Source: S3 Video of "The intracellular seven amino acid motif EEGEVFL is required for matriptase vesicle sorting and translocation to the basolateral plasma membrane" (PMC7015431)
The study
The authors fuse the N-terminal fragment of matriptase, a transmembrane serine protease (residues 1-149: cytoplasmic domain, transmembrane domain, half of the SEA domain), to EGFP. They express this fusion and versions with changes in the cytoplasmic domain in cultured epithelial cells, to ask which residues matter for where the protein goes.

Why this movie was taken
It is one of four live recordings comparing the unmutated fusion with altered versions. MDCK cells (canine kidney) transiently express, by its caption, the EE→AA + L→A mutant, in which two glutamic acids and one leucine within residues 33-39 are replaced by alanine. Green is EGFP, the fusion protein; there is no other marker. Single panel, laser scanning confocal, 37 °C, 5% CO2. The printed clock runs from 0 to about 5 min, about 0.86 s per frame over 350 frames (the caption's frame numbers imply about 1.29 s, so the match is not certain). Scale bar 10 µm.

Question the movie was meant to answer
Where is the fusion protein in the cells, and how, if at all, do the labelled structures move over time?

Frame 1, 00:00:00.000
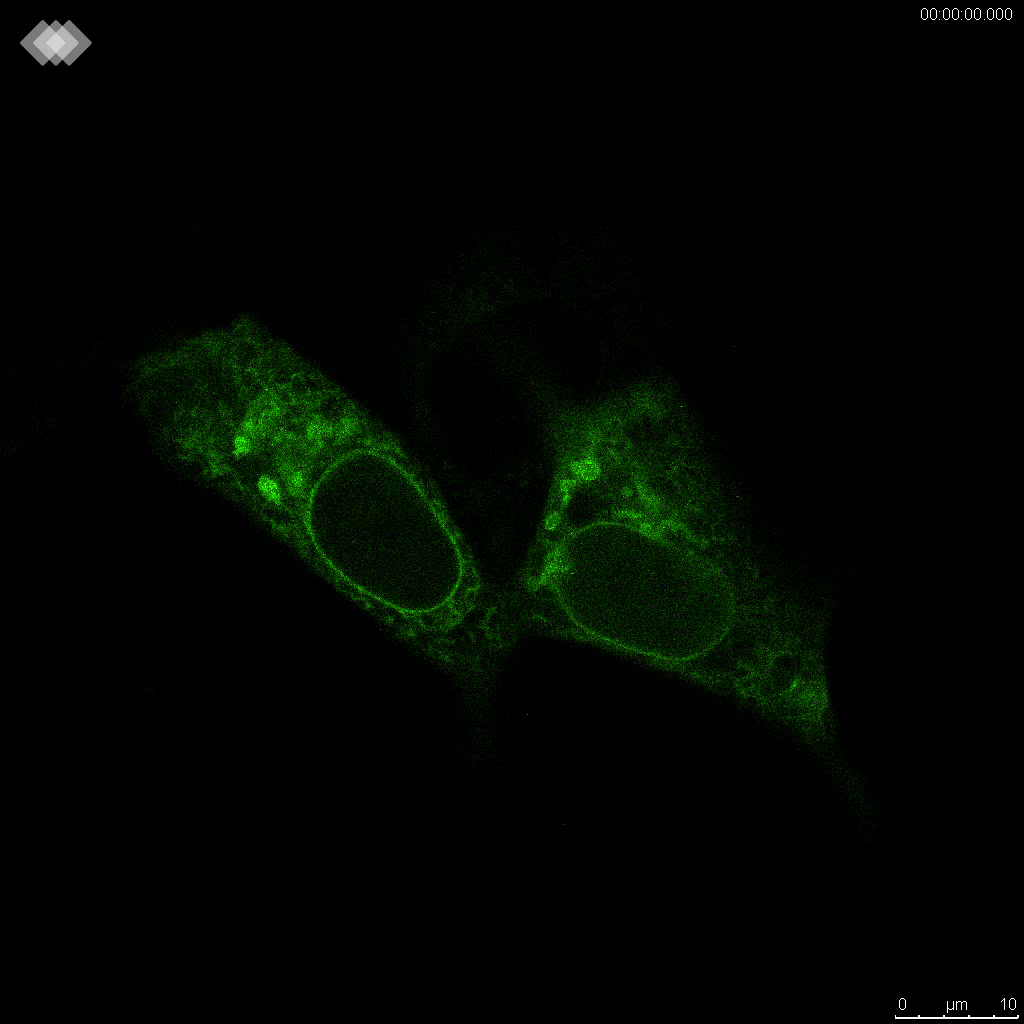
Two transfected MDCK cells are holding the mutant matriptase fusion largely in the endoplasmic reticulum (ER). EGFP traces a thin, continuous rim around each nucleus, as expected for the nuclear envelope, whose outer membrane is continuous with the ER, and it fills the cytoplasm with a fine mesh. Most EGFP therefore behaves as membrane-bound. The nuclear interiors are dim but not empty: the second cell's holds a diffuse signal, about 40% of the level in its perinuclear cytoplasm, with darker round patches that are probably nucleoli. A small soluble EGFP pool is a possible source.

Matriptase is a type II membrane protein: it is inserted into the ER with its short N-terminal tail in the cytosol. From other work, such proteins normally leave in COPII vesicles, pass through the Golgi and travel to the plasma membrane, for matriptase in polarised epithelia the basolateral side. Acidic and leucine-based tail motifs can drive ER exit, as in the transporter NKCC2 (PMC9656672), while a glutamate pair followed by a leucine directs basolateral sorting of some growth-factor precursors (PMC10940456). Replacing two glutamates and a leucine could thus affect either step.

Neither cell shows a distinct surface outline, even where its edge is sharp, which suggests little fusion reaches the plasma membrane. Brighter bodies, roughly 1–2 µm across, lie near the nuclei; they could be Golgi elements, endosomes or lysosomes, or overexpressed protein massed in ER, and EGFP alone cannot decide. Whether they travel is what the coming minutes can test.

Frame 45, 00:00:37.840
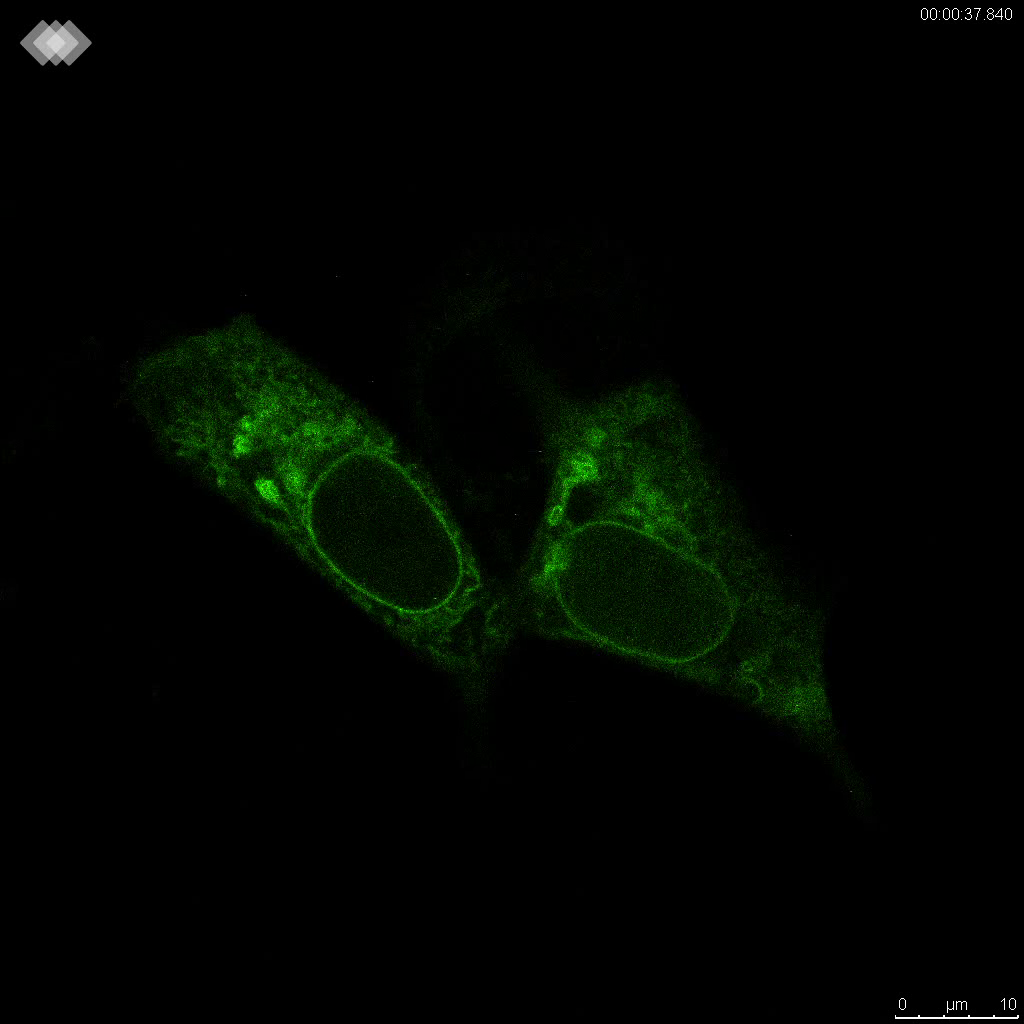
The mutant fusion stays in the ER over these 38 s: the nuclear rims and cytoplasmic mesh persist, and no plasma-membrane outline develops in either cell. Finer ER elements do remodel, as the short tubules beside the first cell's nuclear pole facing its neighbour change shape around a thin loop, and a ring near the far end of the second cell's nucleus shrinks while a curved element opens beside it. ER is normally reshaped by motors and dynamic microtubules, so retention of the fusion need not mean a static organelle.

The brightest bodies mostly hold their places, shifting by about 1 µm or less. In the second cell, a row beside the nucleus runs from a bright knot through a narrow stretch to a small oval ring, whose darker centre is present throughout. That suggests fusion in a bounding membrane, making a solid protein mass less likely for this body; a vesicle or curled ER remains possible. If EGFP follows residue 149, it faces the lumen, where lysosomal acidity would dim it, so a strongly acidic lysosome is a weaker candidate.

One small punctum in the second cell's outer cytoplasm can be followed from about 0:09. It jitters and drifts inward by nearly 2 µm, far slower than sustained motor transport and with no long-range run.

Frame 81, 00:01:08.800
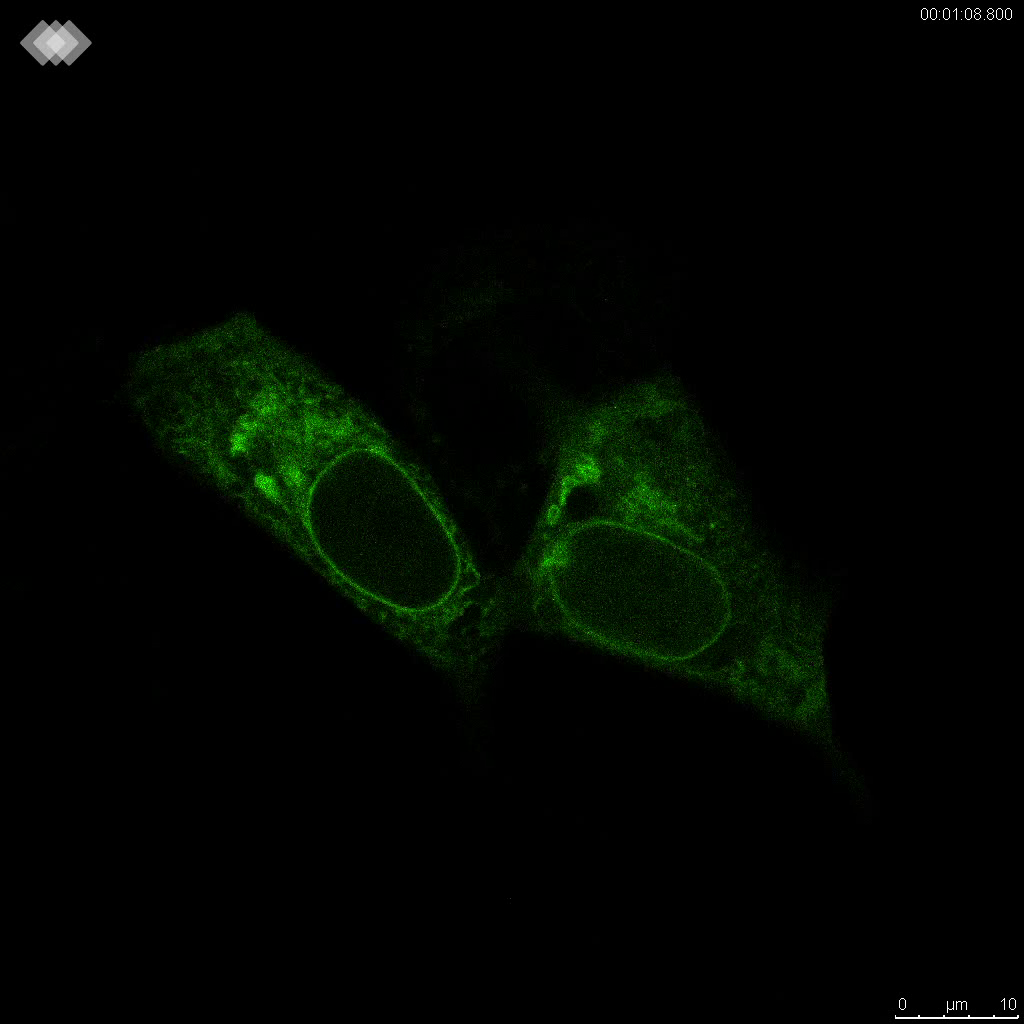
The mutant fusion remains in a continuous ER and nuclear envelope, and the larger bright bodies stay anchored while the thin membranes around them keep remodelling. In the second cell, a curved element near the far end of the nucleus opens over about 10 s into a wavy tubule, which lasts until about 1:00 and then loses definition. By the pole facing the neighbour, a short rod that looked isolated lines up within about 10–15 s as a tubule 1.5–2 µm long running to the thick membrane on the nuclear envelope; its inner part then dims. Tubule growth, retraction or sliding could do this, as could membrane moving through the thin optical section.

The row beside that nucleus keeps its order from knot to narrow stretch to ring, with shifts well under 1 µm. The ring's dark centre persists, though less clearly late on, strengthening the case for a membrane-bounded structure over a solid aggregate. The whole row may be one connected compartment, but a single plane cannot prove it.

No bright body makes a directed run in either cell. That fits ER-derived or Golgi membrane better than freely moving carriers, though perinuclear endosomes can also pause. Still no surface outline appears.

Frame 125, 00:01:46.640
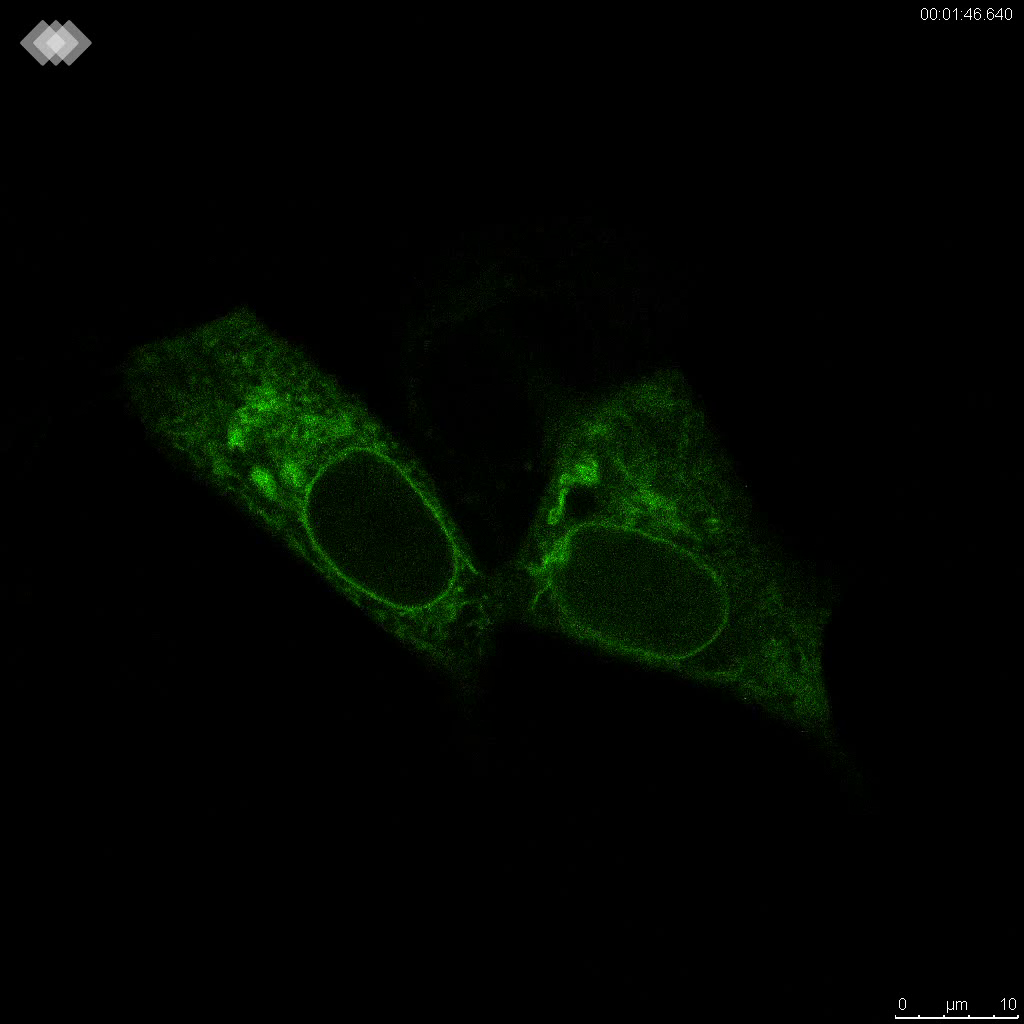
The ER around both nuclei keeps reshaping over these 38 s while the mutant fusion remains in it. In the first cell, the thin loop at the nuclear pole facing the neighbour opens over roughly the first 20 s into a straight tubule about 2 µm long. It appears to run off the nuclear rim, as expected if ER and outer nuclear membrane are continuous. In the second cell, the short rod on the facing side regains its link within about 10 s and becomes one nearly straight tubule, about 2 µm long, leaving the thick membrane on the envelope. Motor pulling or attachment to growing microtubule tips probably straightens such tubules, but sliding into focus could look similar.

The second cell's ring loses its dark centre from about 1:13 to 1:35, while keeping an oval outline, then regains it and tilts. Its end abuts the stretch leading to the knot without a clear join. A flexible membrane body turning through the optical section would do this, so it could still be a separate endosome or curled ER or Golgi membrane.

The first cell's large bodies stay anchored, and neither cell shows long-range carriers or a surface outline.

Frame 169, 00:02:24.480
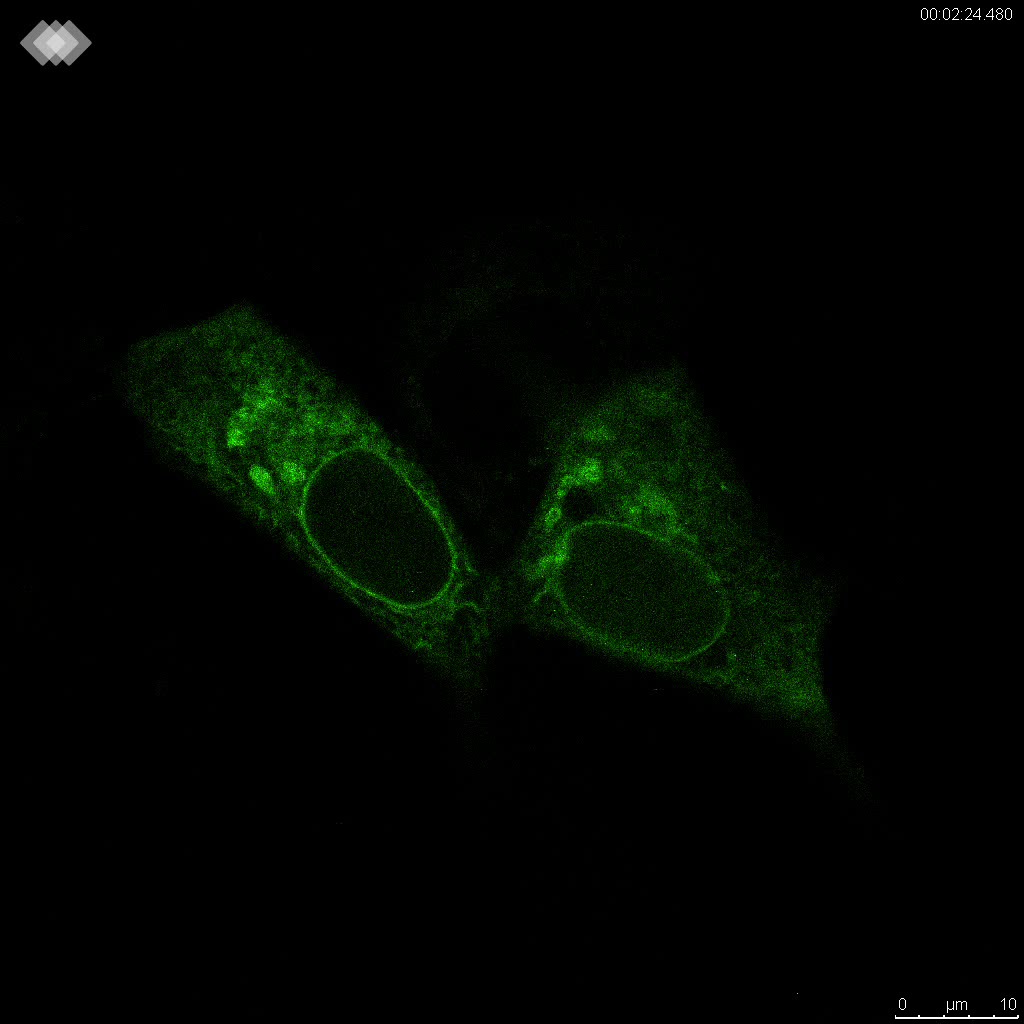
The second cell's ring keeps its rounded shape and dark centre through these 38 s, while the stretch leading to the knot thins, almost disappears around 2:00 and then returns as a faint, beaded link. The ring's independence of the link leaves a separate vesicle-like endosome possible, though a curled ER or Golgi tubule still fits. The row curves beside an unlabelled round space about 2.5 µm wide, probably a vacuole or other organelle lacking the fusion, which may limit how far the membranes move.

In the first cell, the ER at the pole facing the neighbour changes over tens of seconds: the straight tubule gives way to several short, wavy branches, one hooking toward the neighbour. In the second cell, the single tubule by the facing pole stays attached throughout, so such tubules are not all short-lived.

A small punctum in the second cell's outer cytoplasm wanders within about 1.5 µm until about 2:14, more like a tethered or crowded vesicle than a travelling one. The mutant fusion still marks both nuclear envelopes, the large bodies stay anchored, and I see neither directed carriers nor a surface outline.

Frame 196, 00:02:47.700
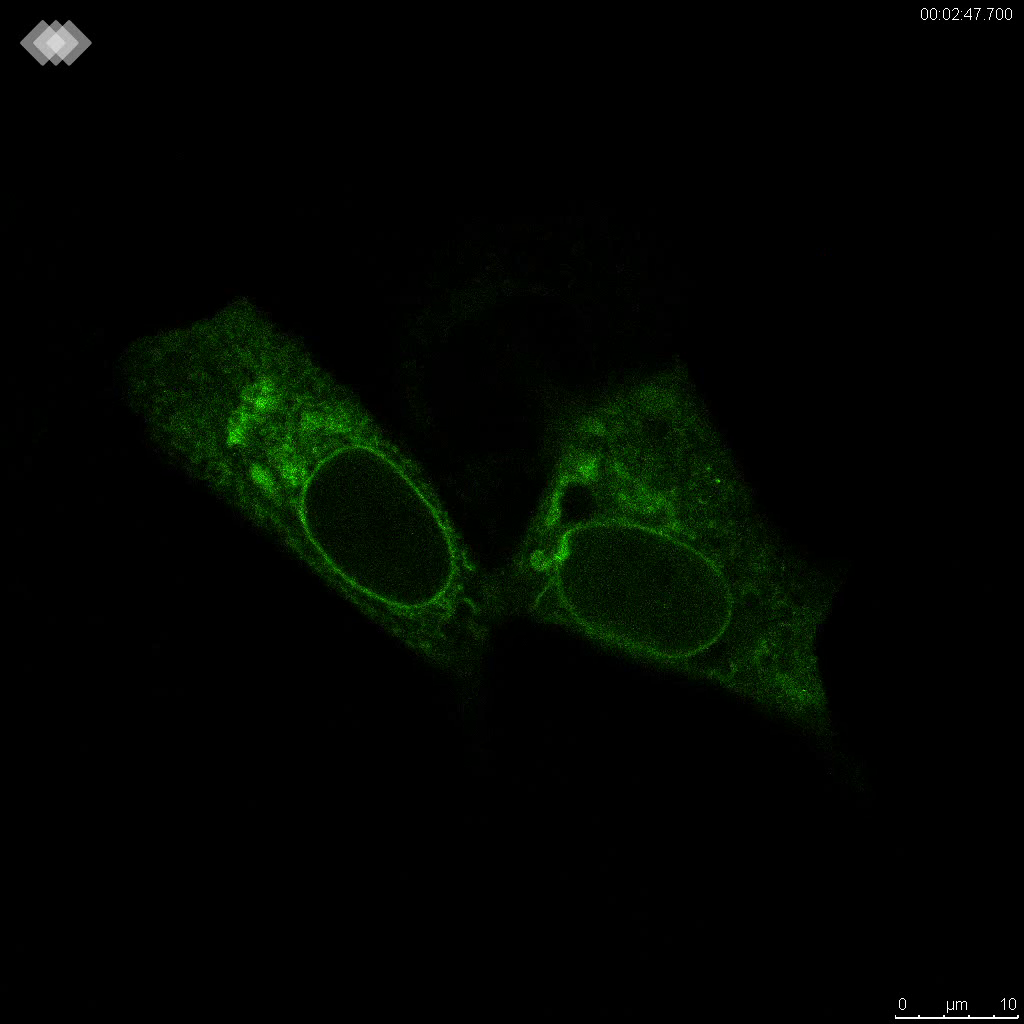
The second cell's membrane beside the nuclear pole facing the neighbour curls into a rounded body while the mutant fusion stays in it. A branch extending from the thick element on the nuclear envelope becomes hooked over about 10 s, then closes by the end into a rounded body roughly 1.5 µm wide, still touching that element. ER tubules or small sheets can bend and fuse with themselves this way, so this is probably local ER remodelling; a vesicle coming into focus is less likely given the gradual hooking. Just beside it, a tubule about 2–3 µm long stays attached, or nearly so, to the nuclear rim.

The older ring beside the unlabelled round space stays oval, but its dark centre fills late as the beaded link up to the knot thickens. Ring and link now look more like one connected, deformable membrane, although a tilt of the ring with a tubule passing beside it would give the same picture.

In the first cell, the branch along the nuclear rim breaks into short pieces, while the arc hooking toward the neighbour persists. Neither cell shows directed carriers or a surface outline.

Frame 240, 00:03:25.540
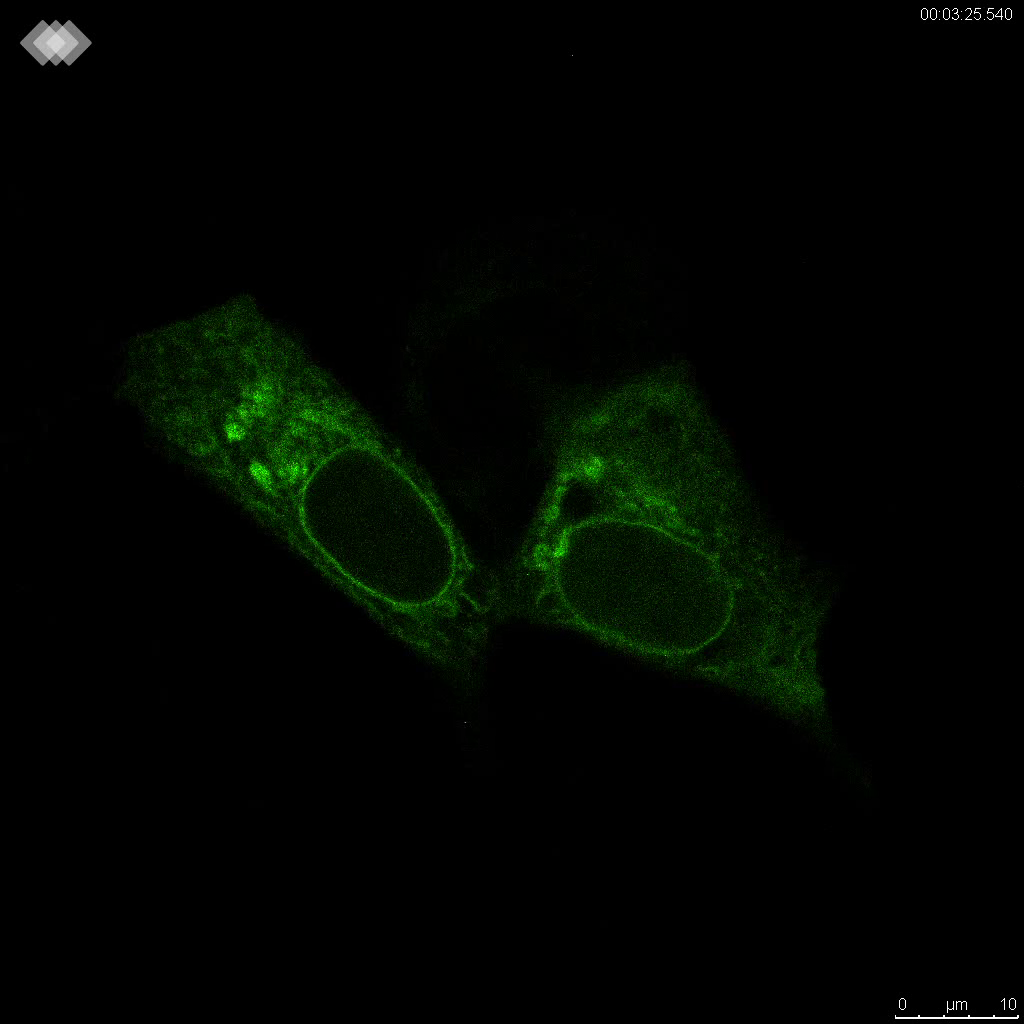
The second cell keeps its newly curled membrane in contact with the thick element on the nuclear envelope throughout these 38 s, so the curl was a lasting rearrangement rather than a flicker. It opens again, though: from about 3:00 the rounded body becomes a C whose gap faces the envelope, without shrinking. A flexible tubule or small sheet held at its base would behave this way. The neighbouring tubule bends but stays attached to the rim; its base thickens in the second half, and short extra pieces appear beyond it.

The older oval body beside the unlabelled round space keeps a filled centre and a tapered link up to the knot for most of the interval, supporting a connected, deformable compartment; a dark centre starts to return at the end.

In the first cell, the arc at the facing pole persists and the branch along the nuclear rim becomes clear again. Its large bodies hold their places with only small changes in brightness. The mutant fusion still marks both nuclear envelopes, with no directed carriers or surface outline.

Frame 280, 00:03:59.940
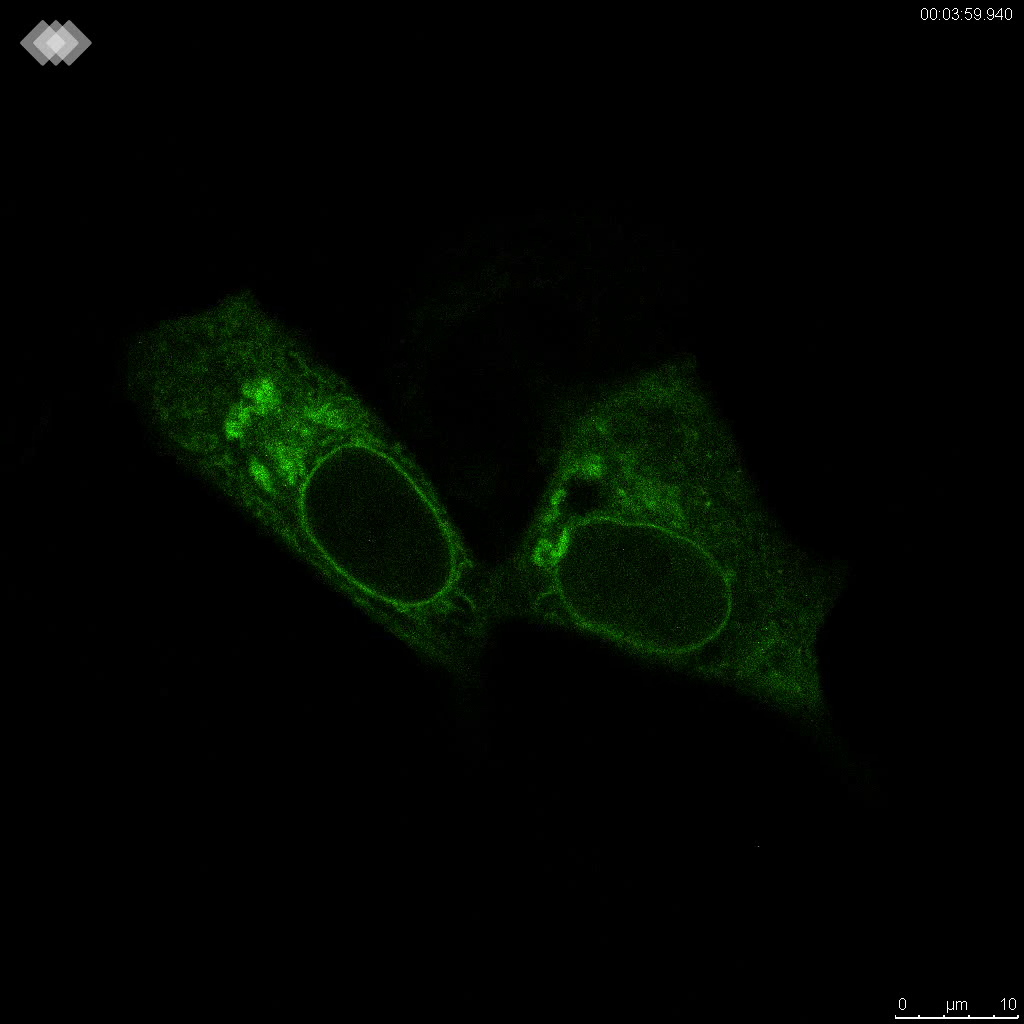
The second cell closes its curled membrane at the nuclear pole facing the neighbour. The C-shaped curl has no clear gap from about 3:36 and then holds a ring with a dark centre, its rim about 1.3 µm across, joined to the thick element on the nuclear envelope. Opening and closing while the base stays put points to a flexible, tethered membrane rather than a free vesicle.

The older body beside the unlabelled round space briefly shows a dark-centred ring again, from about 3:30 to 3:43, still linked to the knot. Its centre then fills, and by the end the row has split into a short rod and a blurred lower body. A tubule could be pinching or dividing, but the narrow link may simply lie out of plane, so a lasting break is unproven.

In the first cell, the uppermost large body enlarges: its brightest area grows from about 0.6 to 2.3 µm² between 3:44 and 4:01, without travelling, as its neighbours hold steady or shrink. Membrane bearing the fusion may be gathering there, or the body may be tilting into the optical section. The mutant fusion still marks both nuclear envelopes, with no surface outline; a few faint cytoplasmic puncta in the second cell show no trackable directed run.

